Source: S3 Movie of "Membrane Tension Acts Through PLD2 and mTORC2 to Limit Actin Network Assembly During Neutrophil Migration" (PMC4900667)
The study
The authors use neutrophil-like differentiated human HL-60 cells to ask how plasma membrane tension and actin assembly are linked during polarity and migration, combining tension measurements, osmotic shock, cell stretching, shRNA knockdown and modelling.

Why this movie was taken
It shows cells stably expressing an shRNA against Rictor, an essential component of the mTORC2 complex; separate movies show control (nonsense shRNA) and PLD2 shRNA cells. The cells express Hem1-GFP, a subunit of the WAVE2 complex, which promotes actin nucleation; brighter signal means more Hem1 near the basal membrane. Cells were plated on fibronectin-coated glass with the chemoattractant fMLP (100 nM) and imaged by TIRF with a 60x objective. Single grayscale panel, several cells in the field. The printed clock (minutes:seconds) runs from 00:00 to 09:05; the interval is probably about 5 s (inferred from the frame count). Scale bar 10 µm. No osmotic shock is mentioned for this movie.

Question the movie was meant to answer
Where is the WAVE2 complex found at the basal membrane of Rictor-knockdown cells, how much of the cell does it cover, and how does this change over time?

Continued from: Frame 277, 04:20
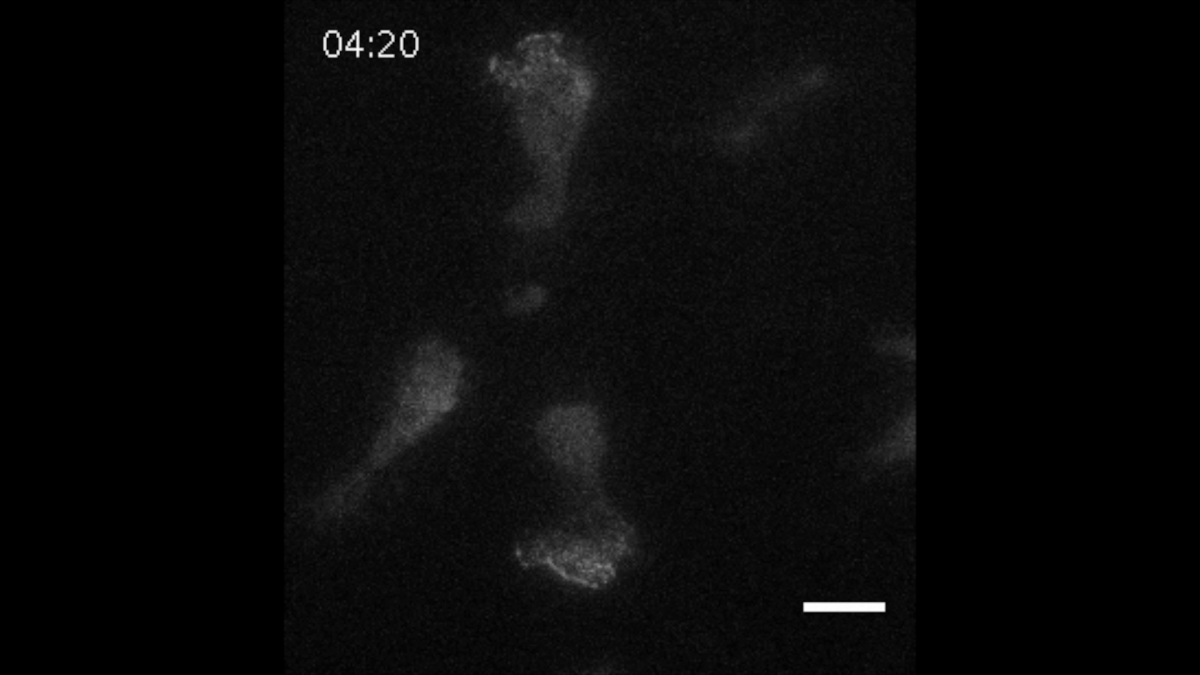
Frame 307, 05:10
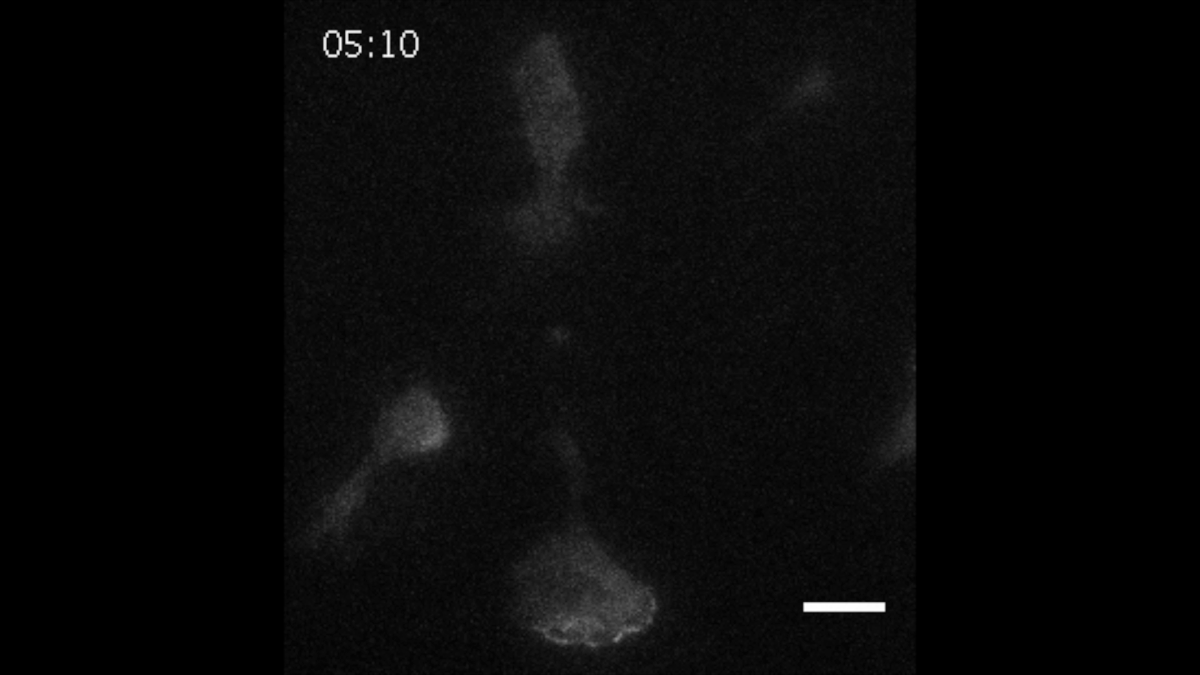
The lower cell turns its uneven front into a coherent, stable one, while the upper cell loses its own. In the lower cell, Hem1 speckles beneath the front give way by 04:35–04:40 to a thin rim about 20 µm long, as expected when WAVE2 recruitment concentrates at the advancing edge. That edge moves steadily, about 7 µm in 50 s. The rear body empties through the neck until only a faint tail remains, probably because rear contraction pushes cytoplasm forward. From 04:50 the rim thins on the side nearer the third cell, so WAVE2 shifts toward the opposite side.

The upper cell's front gains only 1–2 µm more by 04:30. Its ragged rim breaks into puncta by 04:35, shrinks to a tip remnant and is gone by 04:50. The front then stops advancing and narrows from about 12 to 7 µm, supporting my view that disorganised WAVE2 precedes failure. The rear spreads slightly without Hem1 enrichment.

The third cell's brief edge speckles at 04:25 lead nowhere; it retracts about 6 µm and rounds up on its tail. Across these Rictor-depleted cells, front persistence varies more than Hem1 confinement.

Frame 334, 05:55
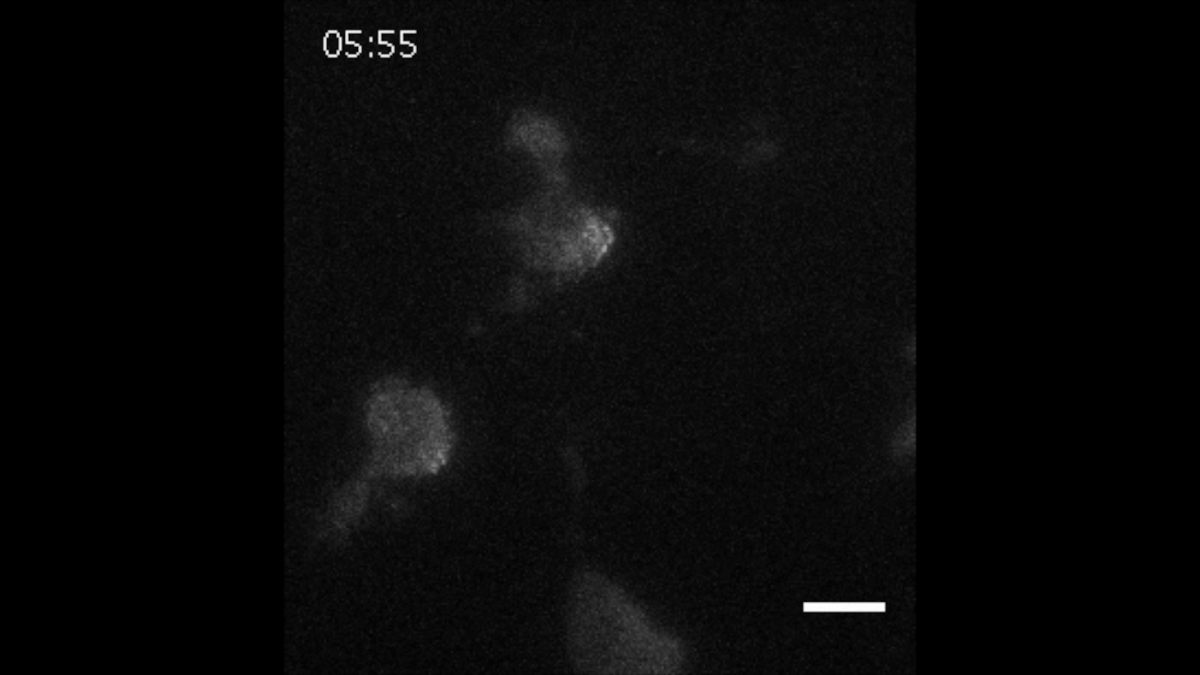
The upper cell reverses its polarity, building a new WAVE2 site on what had been its rear. The failed front withdraws about 9 µm, probably pulled in by contraction with no actin growth to oppose it. The rear, joined to it by a thin neck, brightens diffusely by 05:25, perhaps from returning cytoplasm or closer adhesion. From 05:40 the signal concentrates on one side, which pushes out about 4–5 µm; by 05:55 Hem1 puncta form a crescent there roughly 6 µm long. The rear spreading I noted earlier as unenriched may therefore have been the first step of this reversal. The old front has no Hem1 rim, so the cell replaces its front rather than running two.

The lower cell keeps migrating, but its leading edge leaves the field after 05:30, so the missing rim does not show that WAVE2 was lost.

The third cell spreads from about 8 to 12 µm along its front without a coherent rim, gaining Hem1 puncta at one corner only by 05:55, perhaps the start of a front.

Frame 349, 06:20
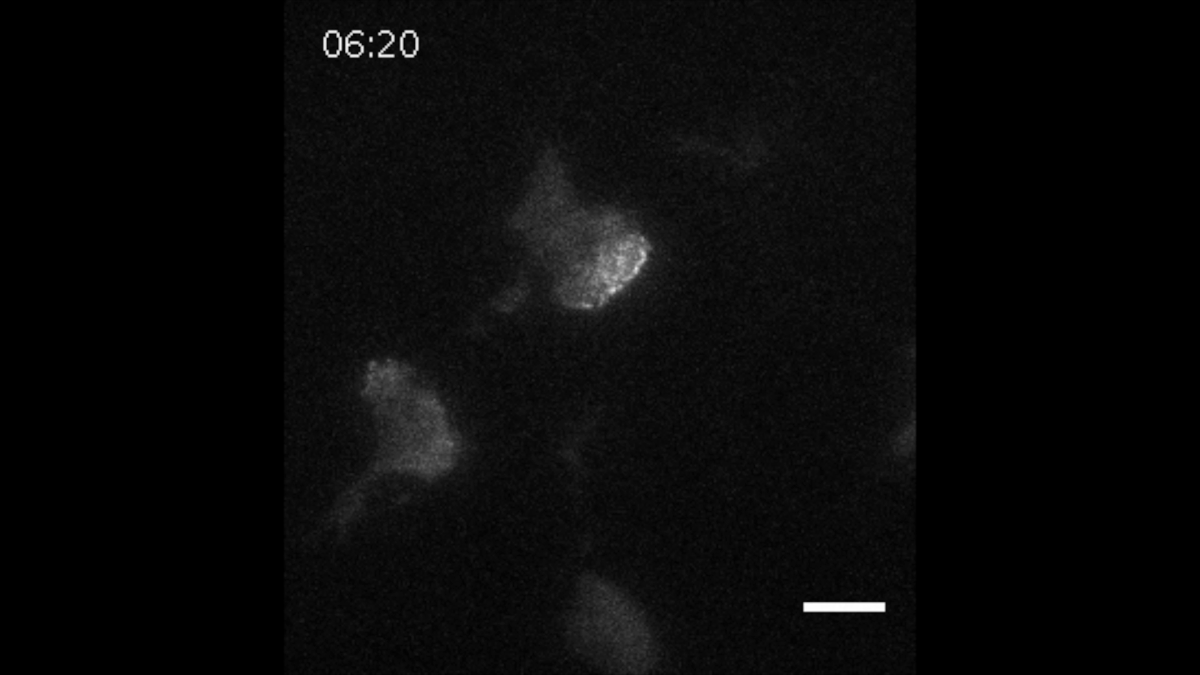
The upper cell completes its polarity reversal: the young WAVE2 site on its old rear grows into a dominant front. The Hem1 crescent widens from about 6 µm to a nearly continuous rim of 13–14 µm by 06:15–06:20, with speckles behind it on the basal membrane. That edge advances about 5–6 µm in 25 s (roughly 13 µm/min), close to the cell's earlier pace, as expected if WAVE2 is again driving Arp2/3-dependent actin growth. The old front holds its rounded tip until about 06:10, then retracts roughly 5 µm in all and merges into the body as a tapering tail, probably drawn in by contraction. In the companion control movie a cell also loses its front and gathers Hem1 near its former tail, so reversal by itself does not point to Rictor loss.

The third cell does not settle on one site. Its corner puncta strengthen by 06:05 and that corner pushes out only 1–2 µm, then they blur and dim; from 06:15 weaker Hem1 puncta appear at the opposite corner, which extends about 2 µm. Two weak sites trading places could mean poor front selection, but ordinary exploratory WAVE2 turnover would look the same.

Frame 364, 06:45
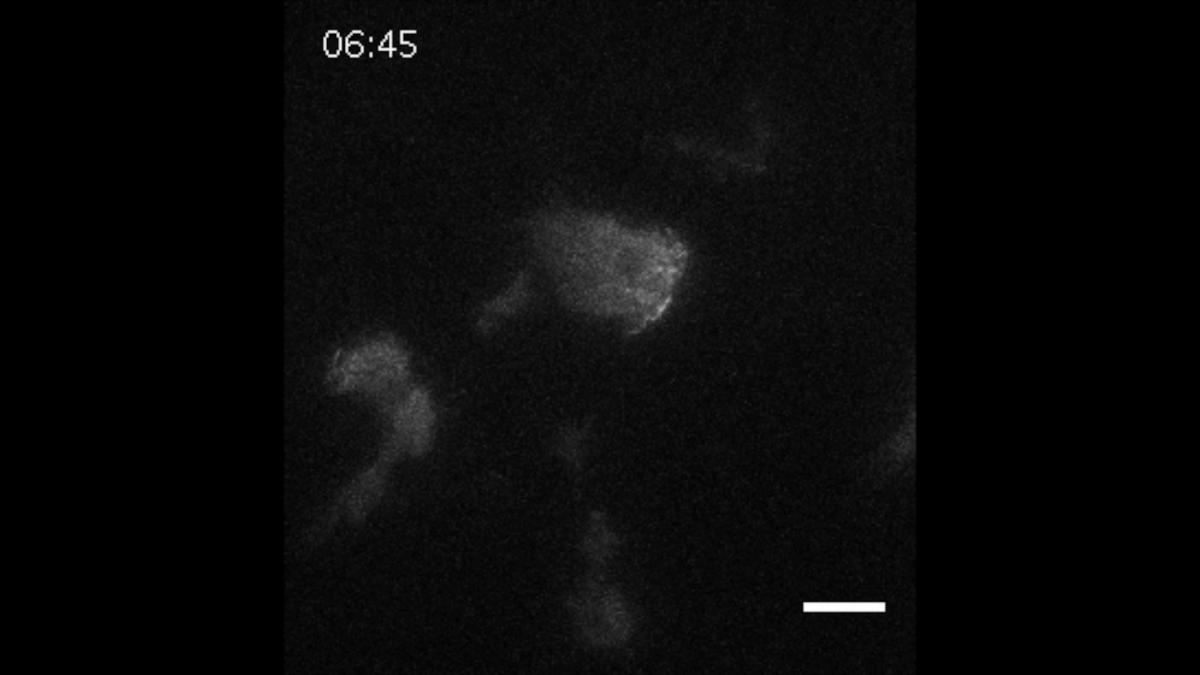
The third cell now puts its protrusion into the opposite corner. That corner, weakly labelled at 06:20, gains distinct Hem1 puncta around its rim by 06:30 and becomes a lobe that advances about 4–5 µm, with a short Hem1 edge by 06:45. The body behind narrows and draws in about 3 µm, so protrusion and contraction are for now aligned, but the edge is short and patchy and not yet a coherent front.

The upper cell's new front advances about 5 µm (roughly 11 µm/min), and its old front is fully absorbed. Its rim stays thin and continuous until 06:35, then persists mainly along one side, about 7 µm, with ragged speckles at the other corner. Similar disorganisation preceded its earlier failure.

The lower cell's far edge is back in view without a Hem1 rim, showing that its front has withdrawn. A narrow, unenriched process reaches about 7 µm toward its old tail, through protrusion or cytoplasm refilling the tail.

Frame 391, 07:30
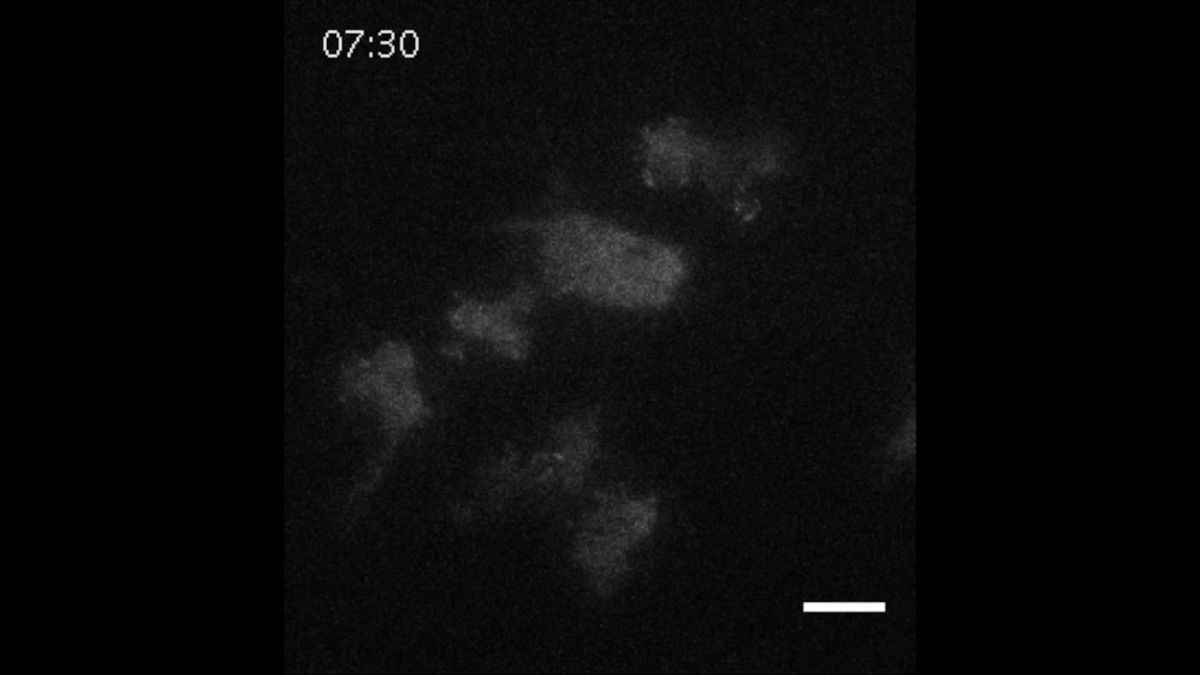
The upper cell's second front fails much as its first did. Its broken WAVE2 rim shrinks by 07:00 to a faint line with one bright corner and is gone by 07:05; the tip gains about 2 µm, then pulls back as far, and the front narrows from about 14 to 8 µm. Hem1 puncta flare at the tip at 07:20 but vanish by 07:30. Ragged WAVE2 has again preceded failure.

The third cell loses its side-lobe edge, briefly concentrates Hem1 at another corner at 07:00, then pulls its lobes in, so the short-lived edge never became a stable front. The lower cell draws in its former front about 6 µm and spreads toward its old rear without a Hem1 rim.

Fainter footprints, probably weakly attached cells, now spread. The one beyond the upper cell extends two lobes, both with puncta at 07:30, and another builds a speckled patch near the lower cell, possibly on that cell's old tail. Several small sites at once would fit loosened restraint after Rictor loss, but freshly adhering cells may do the same.

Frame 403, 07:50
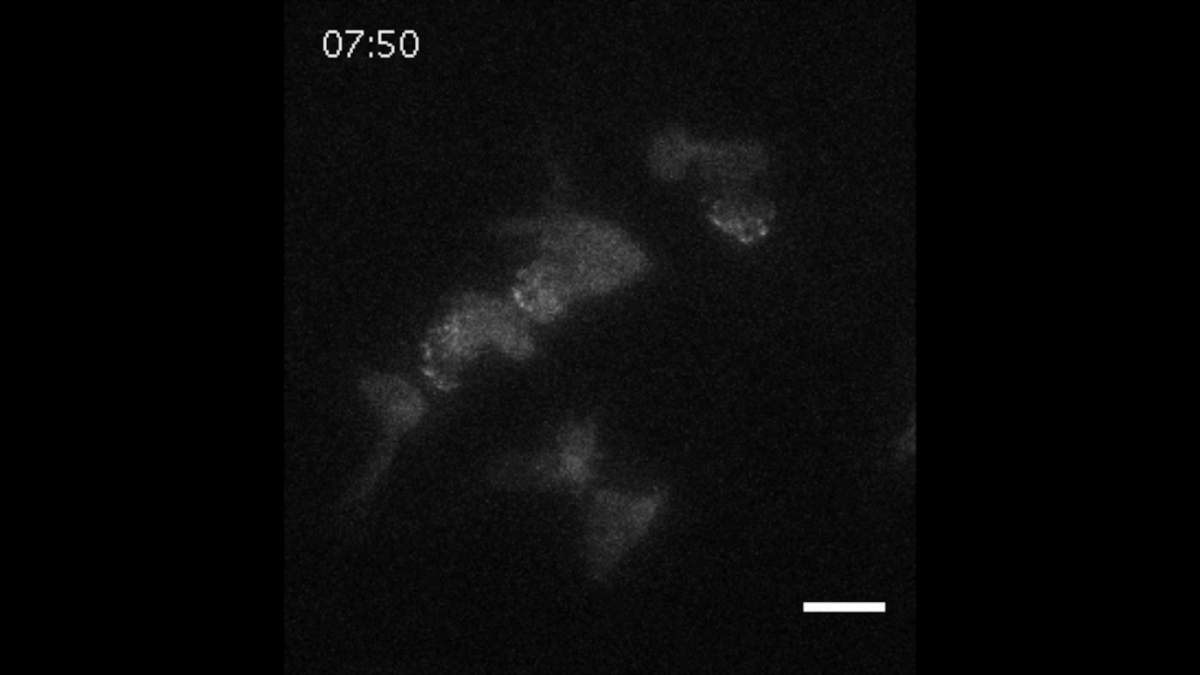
The upper cell repolarises again, building a new WAVE2 site near its rear while its failed tip retracts about 4 µm. Hem1 speckles line the rear flank by 07:35, before a clear lobe is visible, then cluster brightly by 07:45. By 07:50 they form a partial rim on a lobe that has pushed out roughly 4 µm, as expected if WAVE2 recruitment triggers Arp2/3-driven growth. The neighbour's edge lies close enough that ownership of the first speckles is uncertain.

That neighbour, a small cell between the upper and third cells, extends one lobe about 4 µm with a punctate Hem1 crescent, while its other lobe stays unenriched. The third cell withdraws its unlabelled top.

In the cell beyond the upper one, one lobe loses its puncta while the other widens to about 8 µm with a bright rim. If both belong to one cell, it has selected a front, weakening my loosened-restraint reading. The speckled patch near the lower cell loses its puncta by 07:40 and contracts, so it seeded no front.

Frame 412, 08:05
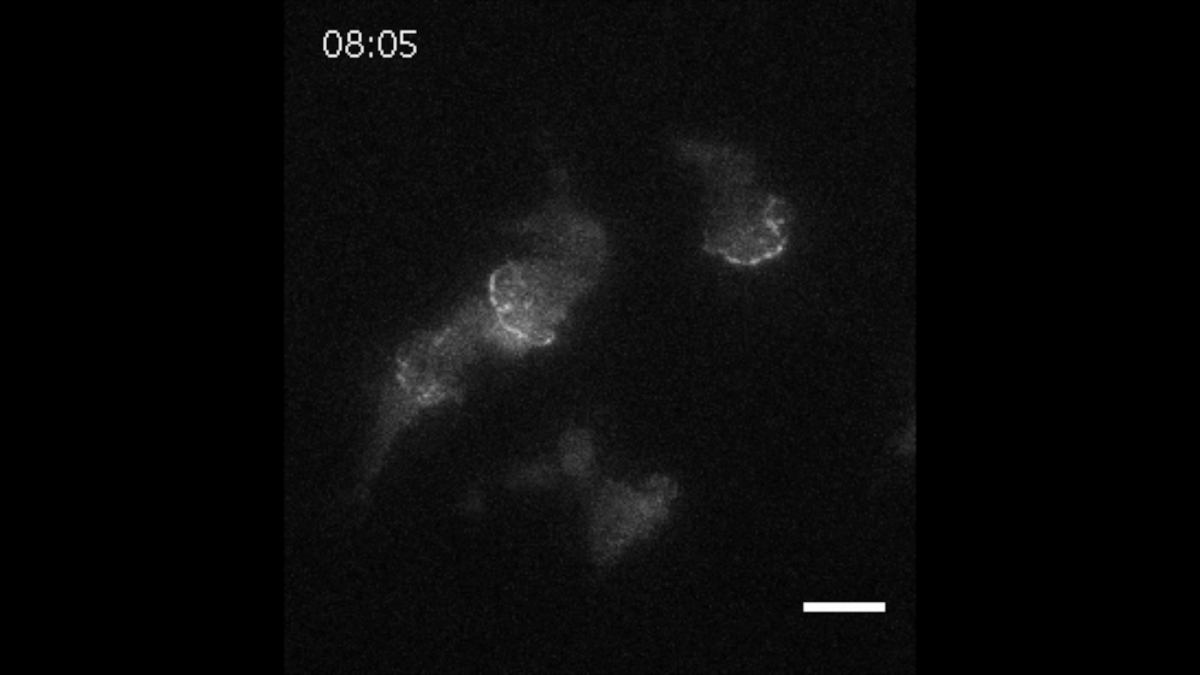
The upper cell and the cell beyond it each turn a punctate WAVE2 site into a coherent front within 15 s, consistent with local positive feedback through Rac, WAVE2 and actin. In the upper cell, Hem1 puncta still outline the new lobe at 07:55, then join by 08:05 into a nearly continuous rim about 14 µm long. The lobe advances 3–4 µm while the old tip retracts about 5 µm and dims, completing a second reversal. Its rim crosses the neighbour's unenriched lobe without breaking, so contact does not necessarily switch WAVE2 off, and the new site clearly belongs to the upper cell.

The cell beyond forms a continuous rim by 08:00 and advances about 2.5 µm as its unenriched part shrinks toward a trailing tail, strengthening the view that it is one cell with a selected front.

The neighbour's crescent pushes about 3 µm onto the third cell but stays patchy. The lower cell shows no rim. These Rictor-depleted cells can still rebuild single, confined fronts.

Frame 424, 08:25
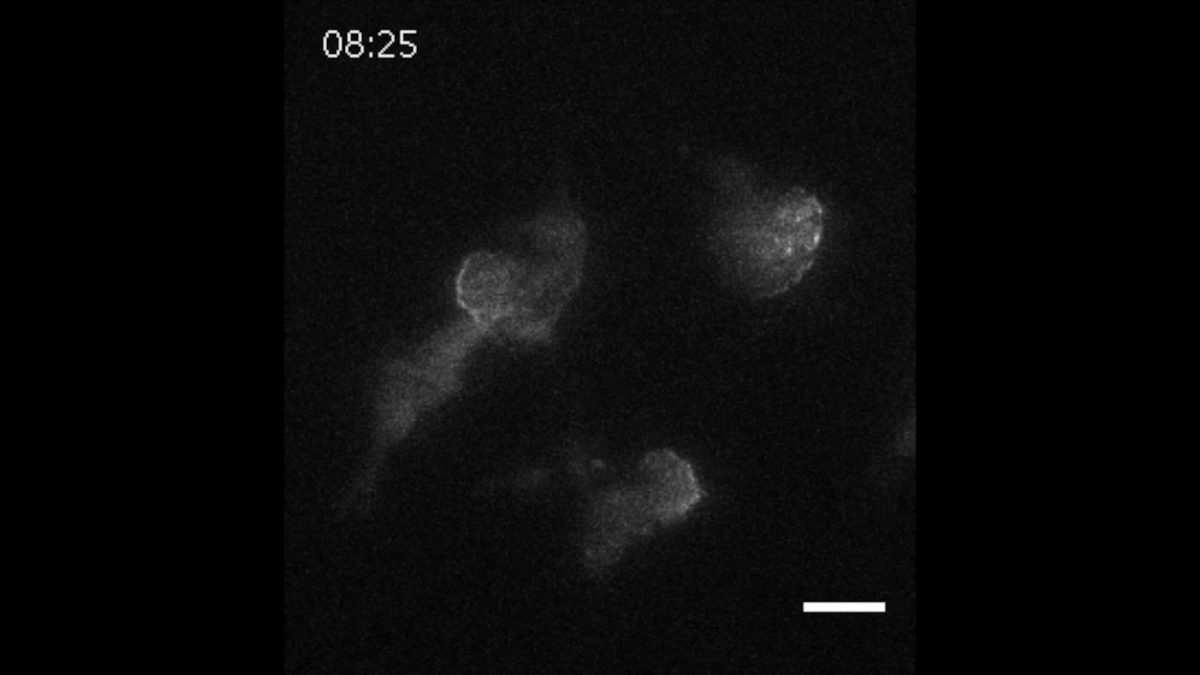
The lower cell breaks its long spell without a front, nucleating a new WAVE2 site at one corner. Weak Hem1 appears there at 08:15 and forms a thin rim about 10 µm long by 08:25, while the lobe pushes out about 3 µm. Its opposite end barely moves, so protrusion leads contraction.

The upper cell narrows its second reversed front. Its rim divides where it crosses the neighbour, with bright puncta at the junction at 08:15; the lower arm then loses WAVE2, leaving about 8 µm of dimming rim on a lobe that still advances about 4 µm. Contact may bias this trimming, though spontaneous turnover could suffice.

The neighbour's patchy crescent breaks into puncta and is gone by 08:25 without maturing.

The cell beyond advances about 4 µm and turns as Hem1 shifts toward one side. Its smooth rim gives way to speckles beneath the front by 08:20. Such disorganisation has sometimes preceded failure, but here protrusion continues. Hem1 still covers only one side of each cell that has a front.

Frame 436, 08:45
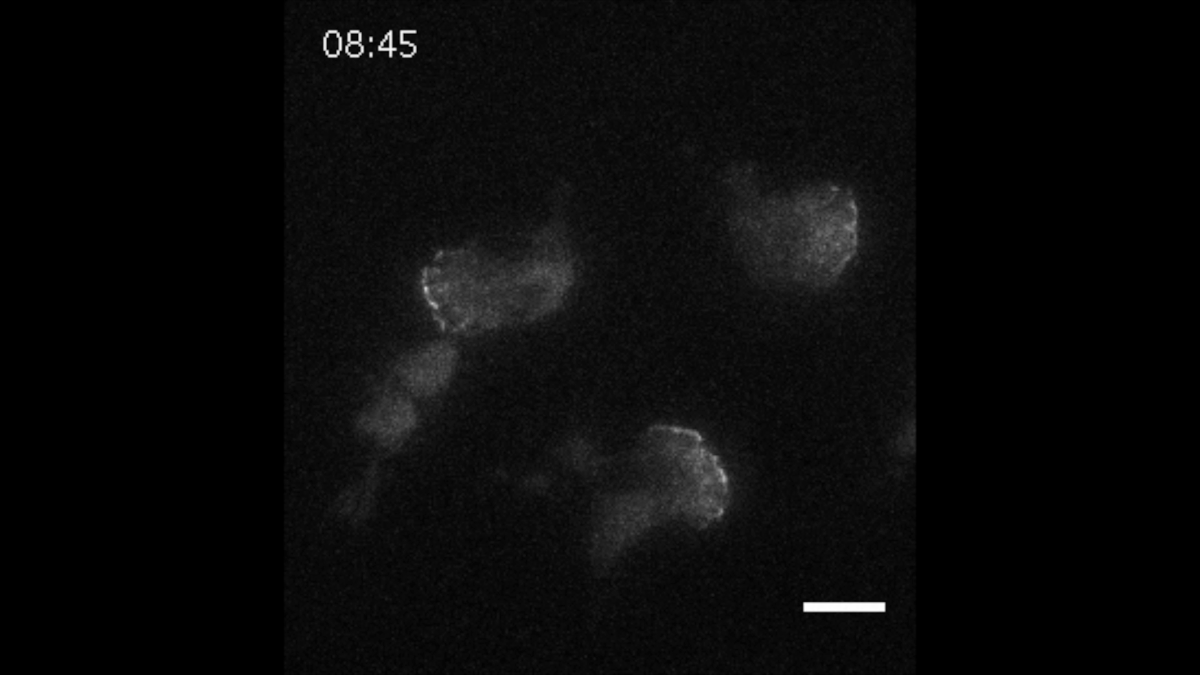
The lower cell turns its new WAVE2 site into a broad front. Bright Hem1 puncta at 08:30 scatter beneath the lobe by 08:35, then a rim spreads along the edge, reaching about 17 µm in two kinked segments by 08:45, while the lobe advances about 3.5 µm. Its old rear hardly follows, so protrusion still outpaces contraction.

The cell beyond recovers order: speckles give way to a thin rim about 12 µm long, and it advances about 4 µm (roughly 13 µm/min), with Hem1 lost from its flank and the rear following. Ragged WAVE2 is therefore not a reliable sign of failure, as I had suggested.

The upper cell regains puncta on its trimmed lower arm from 08:30, widens its front to about 10 µm and advances 4 µm as its rear body draws in.

The neighbour and third cell shrink into two rounded, rimless footprints. Where fronts exist, Hem1 covers one end, suggesting that residual or mTORC2-independent restraint suffices here.

